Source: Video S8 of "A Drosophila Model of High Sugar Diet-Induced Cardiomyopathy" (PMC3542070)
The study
The authors feed adult flies low-sucrose (0.15 M) or high-sucrose (1.0 M) food, record their beating hearts, and test which genes and metabolic pathways matter. One is the hexosamine biosynthetic pathway, a route that uses glucose and includes the enzymes GFAT and OGT. The fly heart is a linear tube.

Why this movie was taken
It shows the heart of a fly with GFAT knocked down by RNA interference using the cardiac driver GMH5-GAL4 (GMH5>GFAT-IR), fed high-sucrose food for three weeks after eclosion. Companion movies show the same genotype and a GMH5 driver control, both on low sucrose. The heart is exposed by dissection and filmed with a high-speed camera; the methods give 100-140 frames per second. The image is greyscale, with no fluorescent marker mentioned for these recordings. Single panel, no printed clock or scale bar; the playback rate relative to real time is not stated, and about half of the file's frames are repeats. The orientation of the heart in the frame is not given.

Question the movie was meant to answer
How does the heart beat, in rhythm and in extent of wall movement, in a fly with reduced cardiac GFAT on a high-sucrose diet?

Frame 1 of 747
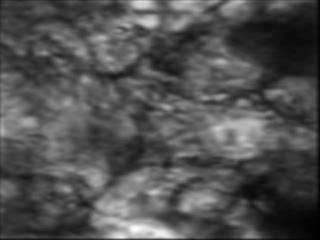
The adult fly heart is a dorsal tube of paired, striated cardiomyocytes that pumps hemolymph through an open circulation. It beats myogenically: calcium entry triggers sarcomere shortening in the wall, the lumen narrows, and relaxation lets it refill through valved ostia. Because the semi-intact heart keeps beating after dissection, wall movement reports the muscle's own rhythm and contractility. Pericardial cells flank the tube, with fat body and other tissue around it.

In this fly, RNAi driven by GMH5-GAL4 should lower GFAT in the heart, limiting how much fructose-6-phosphate becomes UDP-GlcNAc, the substrate OGT uses to modify proteins. Three weeks of high sucrose load that same muscle with sugar, so the beat tests whether hexosamine flux protects or harms it under this diet.

In this first frame the heart cannot yet be assigned to systole or diastole. A paler, finely streaked band crosses the middle of the field and is probably the tube wall, with the darker gaps beside and within it possibly lumen or hemolymph space. The rounded bodies on either side are likely pericardial or fat body cells. Unstained tissue gives weak contrast, so only movement will identify the walls securely, and one still shows neither rhythm nor amplitude.

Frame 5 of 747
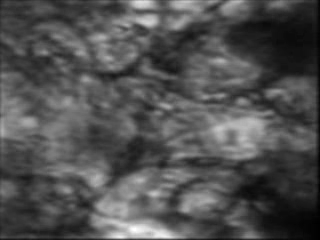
The heart muscle is quiet over this interval, probably in a pause between beats. The rounded, probably pericardial, cells and the bright cell at the end of the streaked band hold their positions. The only change is small: the dark cleft along one edge of the band becomes slightly sharper, mostly in the first step, after which the tissue is almost motionless. This could be the last settling of relaxing muscle, a trace of filling, or simply a clearer image, so it does not show a contraction beginning.

A resting heart should look like this between calcium transients, with few cross-bridges pulling and the tube held open by its own elasticity and by the alary muscles attached to it. But stillness alone does not prove diastole, since a heart held in contraction would also be still. The band remains a candidate for the heart until something moves. The interval contains only two image changes and the playback rate is unknown, so it cannot be given in milliseconds. It says nothing yet about the rhythm of this GFAT-reduced heart.

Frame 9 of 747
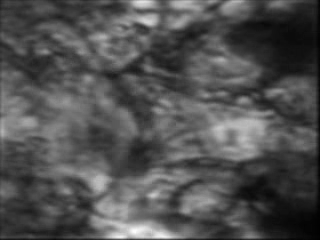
The heart region now makes a small, quick movement, most likely the opening step of a beat. After near stillness, the tissue shifts in essentially one step: a dark space opens obliquely between the broad pale tissue and the streaked tissue facing it, and the pale tissue gains a smooth, curved border. Below, the dark wedge is partly covered as pale tissue moves into it, while the tissue mass bordering it draws back. The bright cell at the far end of the streaked band and the rounded flanking cells shift only slightly, so muscle or fluid acting locally fits better than drift of the whole preparation.

The speed suits a muscle-driven event, but its sign is open. The pale tissue could be distending as hemolymph is pushed in from a contracting neighbour, or the dark space could be lumen widening, or a gap outside a shortening wall. Neither systole nor diastole can be assigned yet.

Both the curved border and the streaked band remain candidates for the wall. The flanking cells have not closed in, so this step by itself is not evidence of strong wall shortening.

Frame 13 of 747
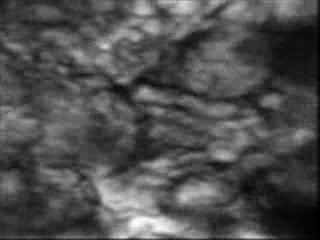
The heart has probably entered a contraction, which follows the small opening movement without a pause. First the oblique dark space stays wide while the flank nearest the pale tissue shifts and the tissue below the cleft brightens and moves. In the next, largest step the rounded, probably pericardial, cells on the two flanks move toward each other, and the band between them breaks up into pronounced lengthwise ridges. The dark space then becomes shallower and loses its clean edge.

Opposed inward movement fits shortening of the circular myofibrils, which would fold the slack wall and pull on attached pericardial cells; simple sideways drift would carry both flanks the same way. Both flanks do not move straight inward, though: the cells on one side also slide along the band, so some lengthwise pull accompanies the closing. The adult heart carries a sheet of ventral longitudinal fibres [PMC5044875], and some ridges could be those fibres coming into focus, because the large bright cell at the band's end loses its outline as tissue moves in depth.

The streaked band now changes most, which makes it the better candidate for heart wall. Systole remains provisional until the movement reverses and recurs.

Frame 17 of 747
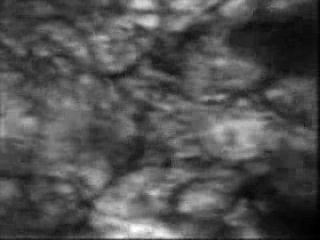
The heart has probably relaxed, reversing the inward movement of the previous interval. Most of the return comes in one step: the band's coarse lengthwise ridges begin to flatten, the rounded, probably pericardial, cells on the two flanks spring apart, and the large bright cell at the band's end regains its outline. The flank cell nearest that bright cell is slower, with nearly half of its excursion left after the first step. By the end of the interval every landmark is back at, or within a hair of, its position before the beat.

This reversal strengthens the provisional reading of systole: opposed inward and then outward movement, with tissue returning in depth, fits a shortening and re-lengthening wall better than drift. Underneath, SERCA is probably clearing calcium so that cross-bridges detach, while the wall's elasticity and its alary muscle attachments pull the tube open.

Relaxation is fast and complete at this sampling, with only a short tail and no drawn-in remainder. A clean luminal edge is still not visible, and a single contraction-relaxation sequence cannot show whether the rhythm is regular in this GFAT-reduced, sugar-fed heart.

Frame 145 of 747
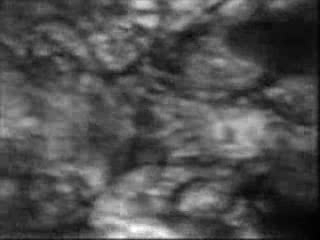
The heart completes eight more beats over this interval and returns to nearly the same resting state, which makes the movement a true cardiac cycle. Strokes come about every 16 to 18 frames with one exception. One beat, fully contracted by frame 121, comes only 10 to 12 frames after its predecessor and starts without the usual bulge being caught first. Its tissue stays drawn in for two images, then relaxes. The next stroke follows after 16 to 18 frames, an ordinary interval. A premature beat from an extra pacemaker discharge is a reasonable guess, but nothing here reports the electrical trigger.

After the early beat the wall region does not rest still as in earlier cycles. The band slowly smooths and its borders sharpen, which could be extra filling or a small body or focus shift. Then the pale tissue abruptly broadens at frame 137, the flanking, probably pericardial, cells swing inward as the band crumples at 139, and recovery follows within two images. This order suggests that the step at frame 9 was distension before systole, probably hemolymph pushed in from a neighbouring segment, though active pull elsewhere could do the same.

Quiet-phase tissue has not stayed drawn in, so there is no obvious lasting contracture. A beat spans only about eight distinct images; at camera rate that would be too brief for a fly heartbeat, so frames were probably dropped and durations remain unknown.

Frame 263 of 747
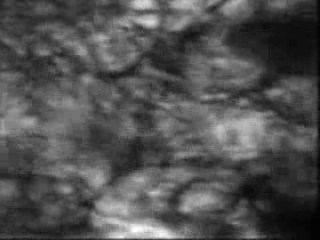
The heart adds seven more beats, at 16 to 18 frame intervals, so this muscle keeps cycling calcium and re-lengthening without visible fatigue or lasting contracture. One cycle rests differently. After the stroke near frame 225 the band stays smooth with sharp borders, and one flank sits displaced along the band until the next stroke near 241; most tissue then settles back within a few images, while that flank returns more slowly. The beat itself arrives on time. More filling or a change in wall tone could do this, as could a body movement or tissue shifting in depth.

In the latest beat the wall region lies almost still, the pale tissue smooths and bulges, and the tissue below it moves next. The bright cell at the band's far end loses its outline one step later as the band folds and the flanking cells close in. Over many beats the tissue around the oblique dark space leads and both ends of the view follow within about one image. Activation or a hemolymph bolus may therefore start near that space, but the sampling is too coarse to prove a travelling wave or give its direction.

The flanking cells now sit almost where they did at frame 145, and the blurred streaks mark early diastole. The usual near-still quiet phase suggests that most refilling comes with the rapid recoil.

Inward excursion remains substantial despite the intended GFAT reduction and sugar load, but one fly without matched controls shows neither protection nor harm.

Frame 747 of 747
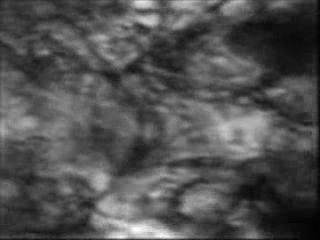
The heart beats about 30 more times to the end of the recording in the same order, at intervals of 14 to 18 frames, with no skipped beat or arrest. Its muscle has kept contracting and re-lengthening to the last frames. In the final full beat the pale tissue smooths and broadens in one step. The band then crumples into ridges as the flanking cells close in, and the recoil is nearly complete within two images. The dark cleft beside the band reopens about one image later, and the wall then barely changes. This supports rapid early refilling, probably driven by calcium removal and elastic recoil, followed by diastasis.

The difference from frame 263 is mainly phase: that frame fell in early relaxation, while this one comes 12 frames after a stroke, when the next bulge is usually due. The pale tissue around the dark wedge has begun to smooth and shift, as it did at frame 9, so the heart is probably entering the next pre-systolic distension.

Resting positions are largely preserved. One flanking cell moves inward as far late in the recording as early, and the opposite one only slightly less, so there is no sign of marked fatigue. This is compatible with preserved contractility despite reduced GFAT and high sugar, but any GFAT effect needs measured diameters and matched controls.

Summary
The fly heart drives its own beat. Calcium entry shortens the wall sarcomeres, and calcium removal with elastic recoil reopens the tube. In this GMH5>GFAT-IR fly on high sucrose, the heart repeats one sequence throughout. The pale tissue smooths and bulges (frame 9), the streaked band crumples as flanking, probably pericardial, cells close in (frame 13), and the tissue recoils by frame 17 into a longer quiet phase.

The heart beats 46 times, on average 16 frames apart. Nearly all intervals are 14 to 18 frames, which is about the limit of the sampling, since only every second frame is a new image. One clear exception is an early beat at frames 121-123, 10 to 12 frames after its predecessor. There is no arrest, skipped beat or lasting contracture. The recording ends at frame 747 as the next pre-systolic bulge is probably beginning. Durations in seconds remain unknown.

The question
Partly answered. Rhythm is the clearer part: the heart beats regularly, varying by about 7% of the mean interval, with one early beat. Wall movement is clearly present and recovers. The flanking cells close in by a similar amount from beat to beat; one moves equally far in the first and last thirds of the recording, and the opposite one about an eighth less late on. These are cells beside the heart rather than two identified walls, so they give neither diameters nor fractional shortening.

The companion movies put this in context. In frames, the GMH5 control on low sucrose beats much less evenly, with clusters and long pauses. The same knockdown on low sucrose beats more slowly, about every 24 frames, and varies more. A wild-type fly on high sucrose for three weeks beats about every 14 frames, fairly regularly. So this fly's heart is at least as regular as those shown. But each movie is one fly, playback rates may differ, and the GMH5 control here is not on the same diet. These movies alone cannot show whether GFAT loss protects, harms or does nothing. More flies, a GMH5 control on high sucrose and a knockdown measurement are needed.

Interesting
1. The heart fires one early beat at frames 121-123, then returns to its usual interval without a clear compensatory pause. The usual bulge is not caught before it. This could be an ectopic beat or a brief pacemaker irregularity, and dropped frames could distort a single interval. Confidence is high that a stroke came early in the file and low for the cause. Original timestamps, longer recordings and calcium imaging along the tube would test it.

2. The pale tissue bulges before the band crumples (frames 9, 137 and 733, and probably 747). A neighbouring segment may push hemolymph into this one before it contracts, or longitudinal muscle may pull first; the adult heart does carry ventral longitudinal fibres [PMC5044875]. The tissue around the oblique dark space leads on average and both ends of the view follow, so no single direction of travel can be claimed. Confidence is high that the order repeats and low for the mechanism. Calcium imaging in cardiomyocytes with tracer particles in the lumen would separate these.

3. The tissue rests differently after some beats: the band smooths and its borders sharpen after the early beat (frames 129-135), most strongly at 227-237, and mildly near 727-731. The next stroke comes on time and the tissue then returns. This could be extra filling or a brief change in diastolic tone, or body or focus movement. Confidence is high that the change occurs and low for its cause. Labelled walls with M-mode tracking across genotypes and diets would distinguish them.

